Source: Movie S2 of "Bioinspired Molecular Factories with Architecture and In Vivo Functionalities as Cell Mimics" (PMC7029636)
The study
The authors load human HepG2 liver carcinoma cells with artificial cargo, then add a "vesiculation buffer" that makes the plasma membrane bud off giant plasma membrane vesicles (GPMVs) containing cytosol but not the larger organelles. They test which cargoes can be passed on to these vesicles and in what state.

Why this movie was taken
It belongs to the tests with liposomes as nanosized subcompartments. HepG2 cells made to express the membrane protein Lck-GFP (green) were incubated for 24 h with PEGylated, slightly negatively charged DSPS liposomes (about 174 nm across) filled with the dye sulforhodamine B (SRB, red), washed, and induced to form GPMVs. The red signal is the dye put into the liposomes; green marks Lck-GFP. Confocal fluorescence, one panel with both colours merged, black borders at the sides. Scale bar 10 µm. No clock is printed and the frame interval is not stated. The file is identified by its number and order; a companion movie uses neutral DSPC liposomes with the same colours.

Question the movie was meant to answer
Where is the red dye relative to the green-labelled vesicles, what form does its signal take, and does it change over time?

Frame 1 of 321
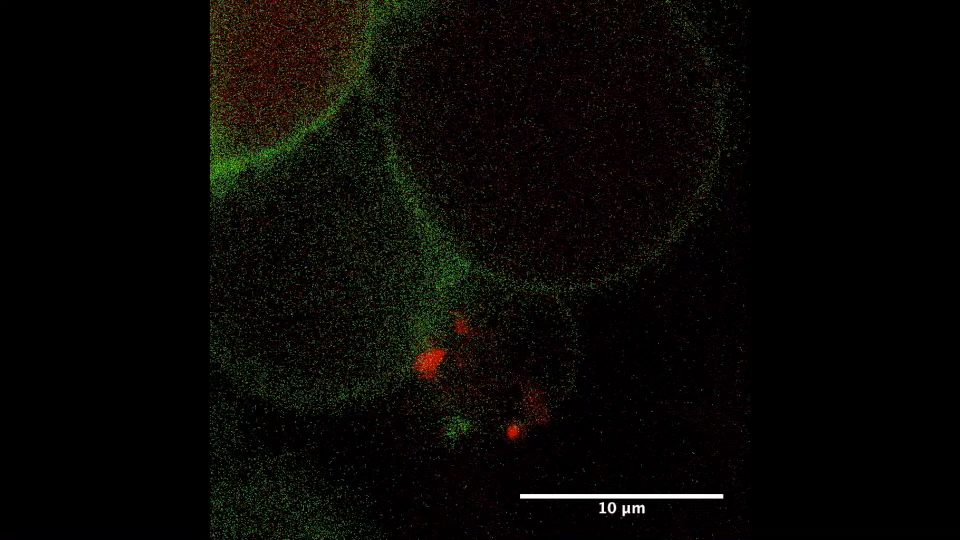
Plasma membrane from HepG2 cells has swollen into closely packed, rounded compartments, outlined by Lck-GFP, which is normally held on the membrane's inner leaflet by its fatty-acid anchors. Vesiculation buffers are known to loosen membrane from the underlying cortex, so that blebs inflate with cytosol and can detach as GPMVs, which lack the actin cortex (PMC5579168); larger organelles are expected to stay behind. Before that, the cells had 24 h to take up the SRB-filled liposomes, listed as the DSPS type, most likely by endocytosis. The test is whether the cargo reaches the vesicles as intact liposomes, in endosomes or lysosomes, or only as released SRB.

At the start, SRB occurs in two forms. The largest fully outlined vesicle, about 17 µm across, is nearly empty of it, while its brighter-rimmed neighbour holds at least five times more as a diffuse, even signal, suggesting free dye in the lumen, although unresolved liposomes could look similar. Concentrated SRB bodies sit in or against a smaller, faintly rimmed compartment about 8 µm across, with weaker haze between them. The brightest are roughly 0.7–1.5 µm wide, too large for single liposomes of the listed 174 nm even allowing for optical blur, so they are probably liposome clusters or dye-filled endolysosomes. One optical plane cannot show whether they are fully enclosed, or whether each compartment has detached from its cell; their motion may help.

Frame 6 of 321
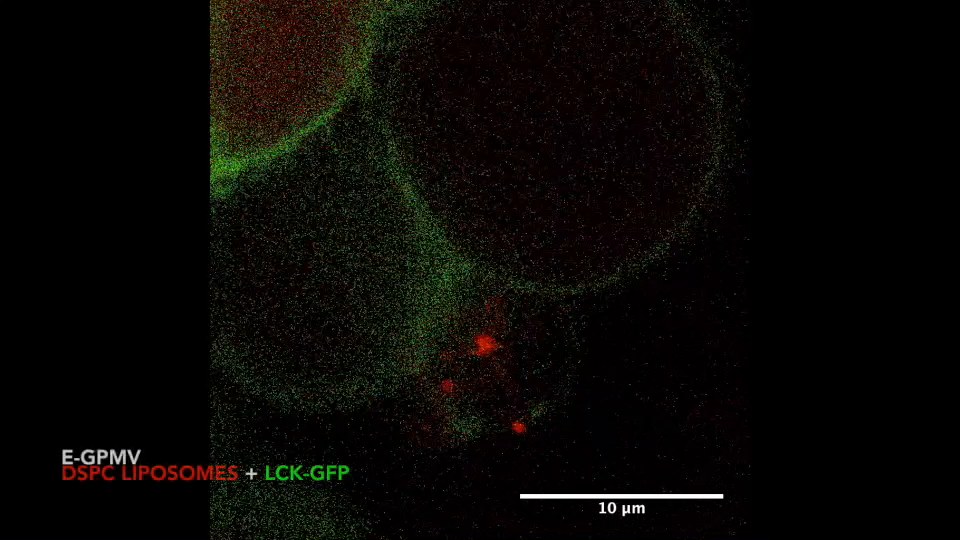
The concentrated SRB bodies are mobile, while the compartments around them hold still. Within the small, faintly rimmed compartment the bodies have rearranged: the large one beside the Lck-GFP-rich contact zone is gone from its place, and a bright one now lies about 2–3 µm away, nearer the middle. The neighbouring rims barely shift, so this is not stage drift. The change comes as one jump between two recorded images, so I cannot tell whether that body moved across or a different one came into focus. The lowest bright body, which lies on the faint rim itself, shifted only about 0.3 µm. Loosely confined particles jostling in fluid, probably by Brownian motion, would explain the larger moves, though flow or residual transport remains possible. Diffuse SRB stays in the brighter-rimmed vesicle, and the largest remains nearly empty.

The movie's own label now names DSPC liposomes in E-GPMVs, and the companion file with the same colours is labelled DSPS, so the cargo here is almost certainly the neutral DSPC liposome and the files have been listed out of step with their captions.

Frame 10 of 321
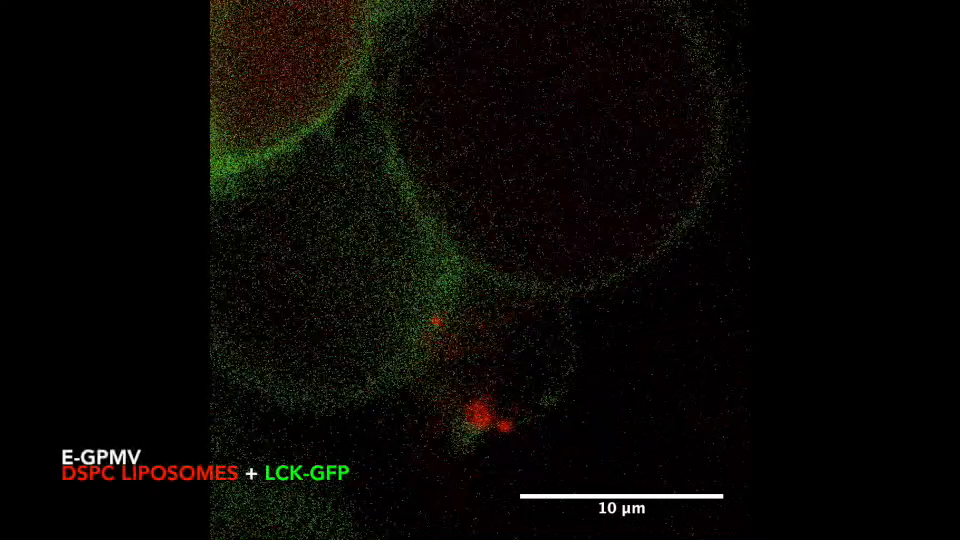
The concentrated SRB bodies reshuffle again in a single step, while the membranes around them barely move. The bright body in the middle of the small compartment is gone from its place. A large one, about 1.4 µm wide, now lies some 3.4 µm away at the compartment's lower edge, beside the Lck-GFP patch and nearly touching the small low body, which shifted about 0.7 µm. The fainter middle body has also vanished, and a small one appears against the contact zone. If these are the same bodies, they moved in opposite directions, which argues against one shared drift and favours independent, Brownian-like wandering. Movement in and out of focus could also explain it.

The haze between them rearranged too, so part of it is probably out-of-focus bodies rather than evenly dissolved dye. The near contact does not show fusion or binding. No body appears in the large vesicle, and its SRB-rich neighbour keeps its diffuse signal, so nothing here shows transfer between compartments.

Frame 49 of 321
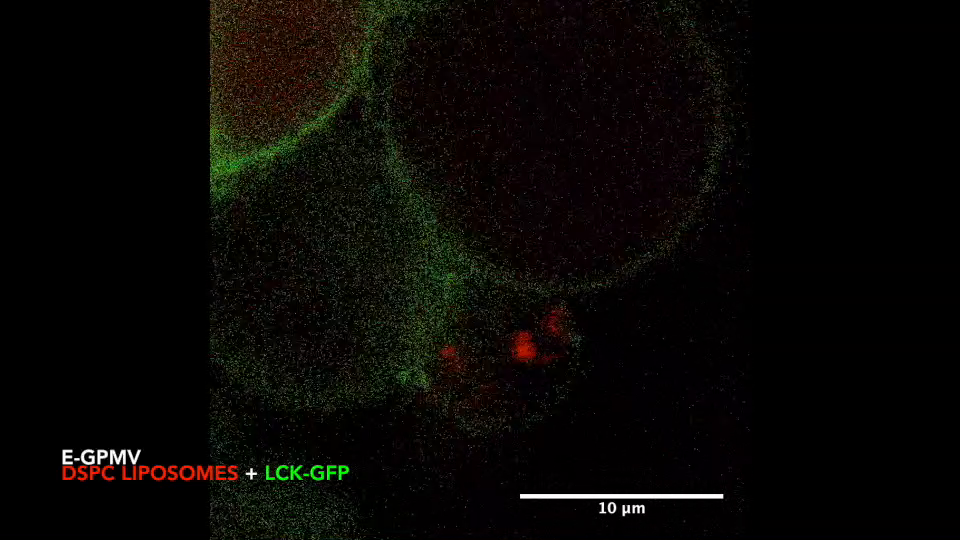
The small compartment behaves like a fluid-filled chamber in which most of the concentrated SRB bodies roam widely. They repeatedly redistribute: at one point several lie against the contact zone with the far side nearly empty, later a bright one touches the outer rim, and now the brightest lie in the outer half of the lumen. I see no steady direction or shared circulation, and their smeared outlines suggest movement during the scan, so Brownian wandering through cytosol-like fluid remains likely. One small body behaves differently: it lingered on the lower rim, within about 1 µm, before leaving that spot, perhaps after loose membrane contact.

The bodies turn back at the faint Lck-GFP boundary, and none enters the large vesicle, which strengthens the case for enclosure. Two Lck-GFP patches also travel along the rim through successive intermediate positions: one leaves the lower rim late and moves about 3.5 µm to the contact zone, while the other climbs about 3.3 µm up the outer side. They move in opposite senses around the same rim, so the compartment is not simply rolling; mobile membrane folds, clusters or attached vesicles would explain them. SRB remains concentrated in distinct bodies, with no clear rise in lumenal haze, so extensive dye release is not evident; the bodies' identity remains unresolved.

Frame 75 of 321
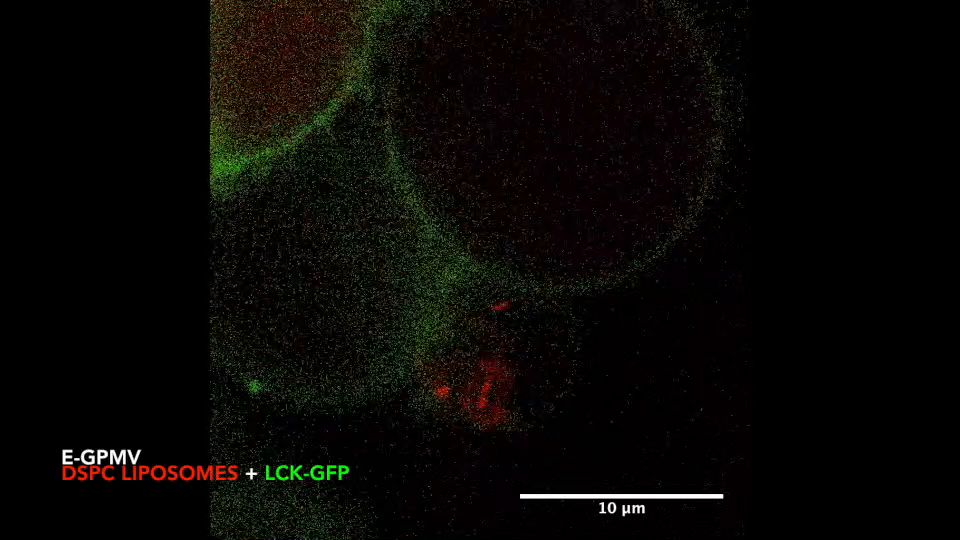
The concentrated SRB bodies keep wandering through the small compartment in depth as well as in the image plane. The same region alternates between compact, bright bodies and broad, dim ones: a disc about 2 µm wide appears and is followed by sharp bodies near opposite rims, and now a diffuse patch about 3 µm tall, crossed by a bright streak, lies in the lower part of the lumen. Defocus and movement during the scan explain these changes better than swelling or bursting, because the haze comes and goes without building up as released dye would. One body briefly overlaps the Lck-GFP-rich contact zone, probably where a sloping membrane shares the optical section, but no body appears beyond it.

Several Lck-GFP patches are visible at once on the small compartment's rim and keep shifting. The outer one moves about 2 µm toward the large vesicle, a new one slides about 1 µm along the lower rim, and the one at the contact zone stays put; a separate bright patch now marks the lower rim of the neighbouring compartment. A lone SRB spot appeared once outside the compartments, about 8–9 µm from the small one's rim, so at least one particle is probably free in the medium; its origin is unknown. The large vesicle remains nearly empty.

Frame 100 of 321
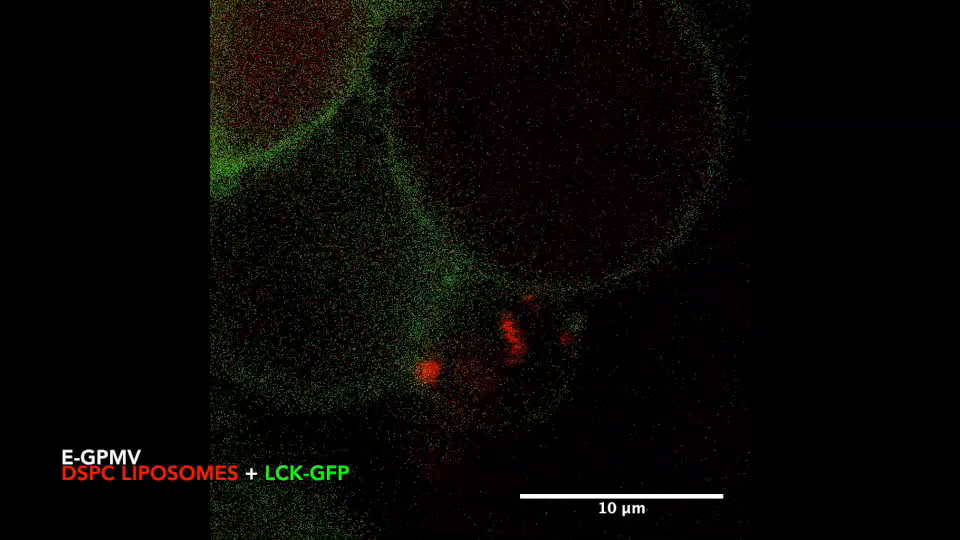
The SRB bodies still wander through the small compartment's fluid lumen, and the scan now catches that motion. One body is drawn out into a jagged streak about 2.7 µm long, as expected if it jittered sideways and drifted while successive lines were recorded; those reversals fit Brownian motion better than steady motor transport. Bodies gathered near the outer rim, then spread along much of the boundary, and now a bright one about 1.2 µm wide sits against the contact zone. At least four share this compartment.

A ring about 2.5–3 µm wide with a central spot appeared briefly. It could be an endolysosome containing a particle, but its transience favours an out-of-focus body.

Two Lck-GFP patches slide along this compartment's rim from opposite ends: one comes about 1.9 µm down the outer side, away from the large vesicle, while the other advances about 1.5 µm up from the lower rim before it fades. Their converging paths rule out rotation of the whole vesicle as the shared cause and suggest independently mobile membrane folds or attached vesicles. A small SRB body lies beside the outer patch late in the interval, perhaps loosely attached or there by chance. Faint SRB below the lower rim is too blurred to show escape. The large vesicle stays nearly empty, and its SRB-rich neighbour's diffuse signal persists.

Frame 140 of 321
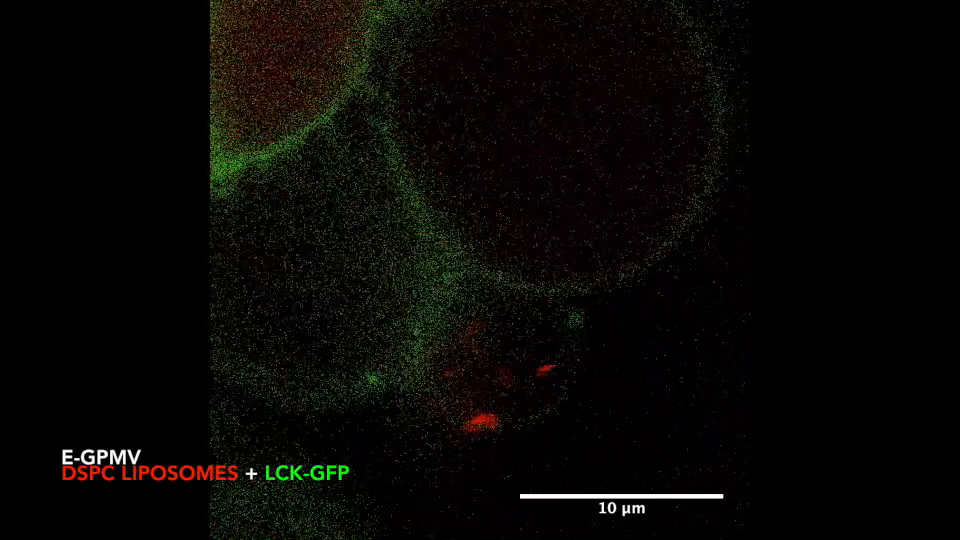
The small compartment still holds its SRB bodies in a fluid lumen where they wander independently, and at one point at least five are visible at once. Bodies that were drawn out lengthwise earlier now appear flattened: one on the lower rim is about 1.7 µm wide but only about 1 µm tall, and another is a short tilted sliver. This is the scan cutting a moving body short rather than stretching it lengthwise, so the bodies keep changing direction, which supports Brownian motion.

A disc about 3 µm wide returned near the outer rim, dim apart from a central spot, then broke up. A defocused body remains the simplest reading, though a large endolysosome is possible. One blurred body briefly lay just below the contact zone, so the lumen may extend beyond its outline in this plane; escape is not shown.

The outer-rim Lck-GFP patch is less constant than the bodies' container: it moved about 1.3 µm down the rim, was missing from several images, and then reappeared near the large vesicle, where it has stayed within about 1 µm. It may have slid out of the optical plane and back, or been replaced. Another patch appeared on the neighbouring compartment's lower rim. Lumenal SRB haze does not build up, so substantial dye leakage remains unsupported.

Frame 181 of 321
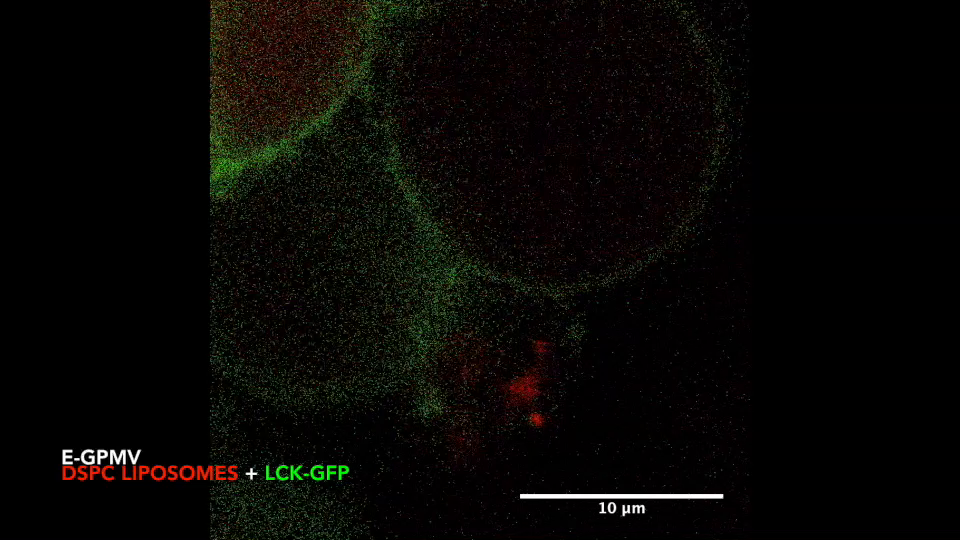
One small SRB body now appears held at the membrane while the others roam. From frame 151 it is seen in every recorded image on the small compartment's lower outer rim, shifting by 0.5–2.8 µm along about 3 µm of that rim while its distance from the compartment's centre varies by only about 0.1 µm. Slowing by a nearby wall would not hold it so tightly at one radius, so if it is one particle, attachment that lets it slide over fluid membrane is more likely. It straddles the Lck-GFP line, so the side it sits on is undecided.

The free bodies explore up to the boundary with the large vesicle, and that boundary holds. A body about 1.8 µm wide presses against or overlaps the large vesicle's Lck-GFP rim, and it, or others, appears there in three successive images about 1 µm apart before leaving. The rim is not visibly dented and no SRB body appears beyond it, so this was probably passing contact rather than docking or fusion. The rest scatter into at least four bright bodies, then broaden into a patch about 1.6 µm wide.

On the neighbouring compartment's lower rim, an Lck-GFP patch passes through successive positions over about 4.4 µm, away from the small compartment, then disappears, as a membrane fold or attached vesicle sliding along would do. A dim SRB patch recurs just below the small compartment's faint outline, so full enclosure remains unproven. The large vesicle stays nearly empty and its neighbour keeps its diffuse SRB.

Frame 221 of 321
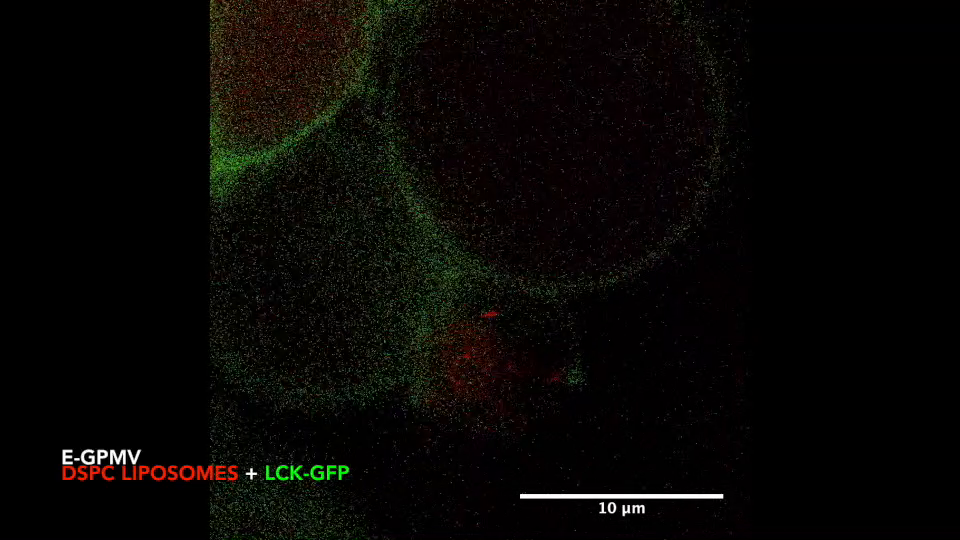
The SRB bodies still wander through the small compartment without emptying their dye into it. The current frame has a dim, bounded disc about 3 µm wide beside the contact zone. Freed SRB should spread through a lumen this small within a fraction of a second, so a patch confined to one side is more likely a defocused body, or possibly a dye-filled endolysosome, than a burst liposome cluster. A thin sliver above the disc again suggests a body leaving during the scan.

The compact body on the lower rim stayed within about 0.2 µm for three recorded images while the others jumped by micrometres, then left that spot. It lay on or just beyond the faint outline, so temporary membrane attachment is likely, from either side. A lone SRB spot also appeared about 8 µm outside the compartment, so some particles are probably free in the medium and attachment from outside is possible. Another body touched the large vesicle's rim and blurred away; nothing appeared inside.

The outer-rim Lck-GFP patch now lies over 2 µm farther down than at the start of the interval, beside a faint SRB body, after an excursion in the other direction and back. It may have slid or been replaced by another patch.

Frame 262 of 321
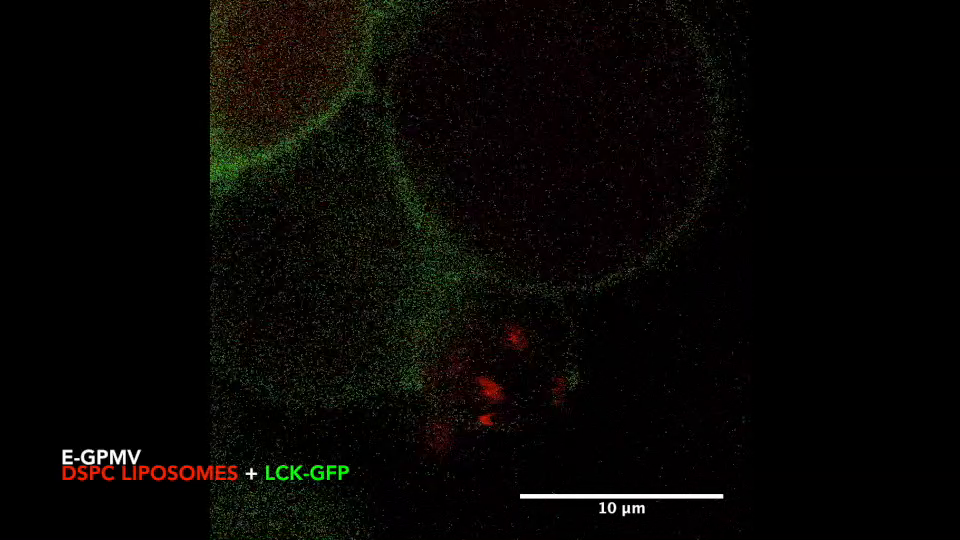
The small compartment's SRB bodies are still wandering and still holding their dye. The dim disc was replaced by separate bright bodies, which gathered beside the contact zone, then appeared toward the outer rim, and now at least five are scattered. The haze did not spread or build up as released dye would, which supports defocus for the disc.

One blurred body, about 1.4 µm wide, now lies roughly 1 µm below the faint lower outline, where weak SRB had already appeared. It could occupy an out-of-plane bulge of the compartment, or lie outside or in another structure; no crossing was seen, so full confinement remains unproven. Faint SRB spots also appeared briefly 4–5 µm outside the compartment, probably particles in the medium.

An Lck-GFP patch on the neighbouring compartment's rim appears in successive positions about 4 µm along its lower edge, here always toward the small compartment, then disappears. That favours a membrane fold or small attached vesicle sliding over a fluid membrane, more than unrelated patches coming into focus. The small compartment's outer rim carries two patches at once in one image, so positions there cannot always be joined into one path. The large vesicle stays nearly empty and its neighbour keeps its diffuse SRB.

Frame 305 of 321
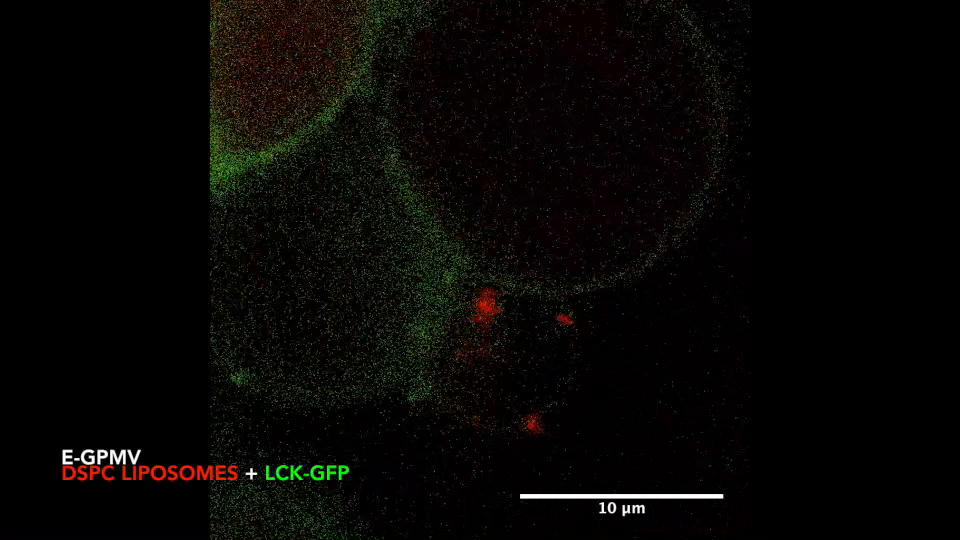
The SRB bodies still wander separately inside the small compartment. Over these images they scatter, give way to a dim disc about 2 µm wide, then reappear as two small slivers close to the large vesicle's rim and as compact bodies elsewhere. The disc leaves no lasting haze, again favouring defocus over dye release. The body below the lower outline shifted about 1 µm toward the contact zone and then vanished, with no crossing seen, so its location stays unresolved. From the middle of the interval, an SRB body recurs on the lower outer rim, moving within about 1.5 µm along it but hardly toward the centre, so it may be loosely attached to the membrane.

The neighbour's lower-rim Lck-GFP patch reverses: it moves on about 1.4 µm toward the small compartment, then turns and travels about 5.5 µm back the other way through successive positions. A patch that turns round is more likely a fold or attached vesicle diffusing over fluid membrane than one carried steadily. The small compartment's outer-rim patch shifts about 3.7 µm toward the large vesicle, then fades, although more than one patch may be involved. SRB bodies near the large vesicle do not enter it, and the upper neighbour keeps its diffuse SRB.

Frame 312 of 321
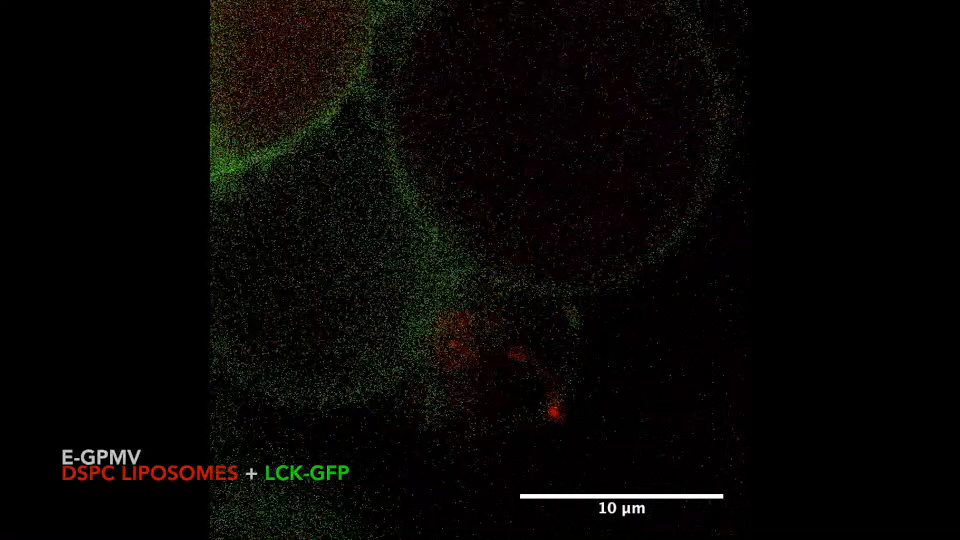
The small compartment still carries its SRB as separate, mobile bodies, which rearrange in one step and then hold because the image repeats. The bright body near the upper contact zone gives way to a dim disc about 2 × 3 µm with a small central spot, lying lower against that zone. The lumen beside the disc stays dark, which argues against burst liposomes, since freed dye would fill it. Similar discs have come and gone elsewhere, so a defocused body remains likeliest, though the central spot keeps a large endolysosome possible.

The lowest bright body, if the same one, moved about 1.2 µm along the outer boundary and is still on the rim, consistent with loose attachment to membrane. A faint patch with both Lck-GFP and SRB signal now marks the rim below the large vesicle, close to where an SRB sliver lay; this could be attachment or chance overlap. The neighbour's lower-rim Lck-GFP patch is gone. The large vesicle stays nearly empty, with no drop in its faint SRB signal as the label begins to fade.

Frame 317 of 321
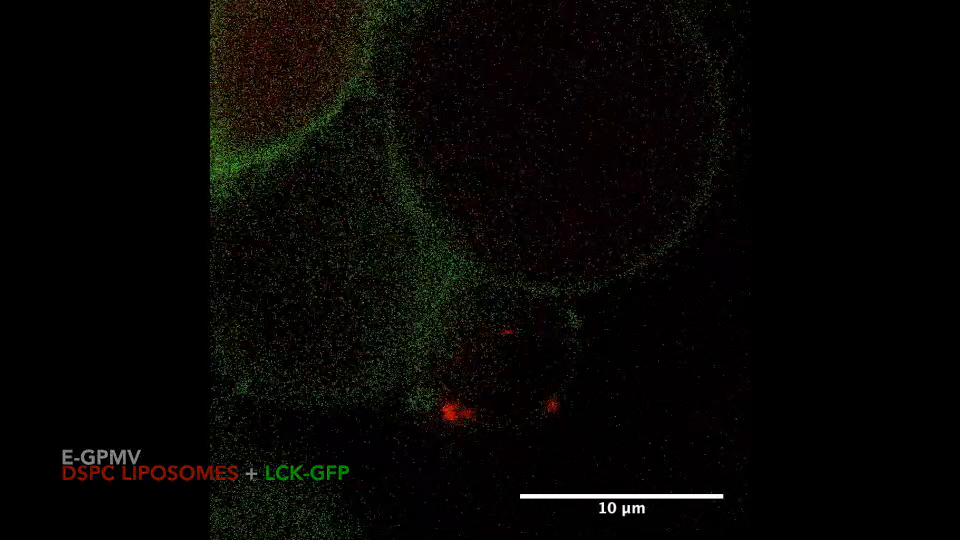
The SRB bodies rearrange once more in a single step, and their dye stays concentrated; the image then repeats. The dim disc beside the contact zone is gone, and a bright two-lobed body about 1.7 µm wide now lies roughly 3.5 µm away, at the compartment's lower edge. It could be the disc's source returning to focus or a different body. The lumen where the disc lay keeps only weak, patchy signal, so defocus still explains it better than dye release. The two lobes may be a liposome cluster, touching endolysosomes or chance neighbours. A thin sliver nearer the large vesicle again suggests motion during the scan, while the outer-boundary body shifted only about 0.3 µm, as if slowed near membrane.

The rim patch below the large vesicle keeps its Lck-GFP but no longer shows clear SRB, which favours passing overlap over stable attachment. Another Lck-GFP patch now sits beside the two-lobed body, though binding is not shown. The large vesicle stays nearly empty, and the upper neighbour keeps its diffuse SRB.

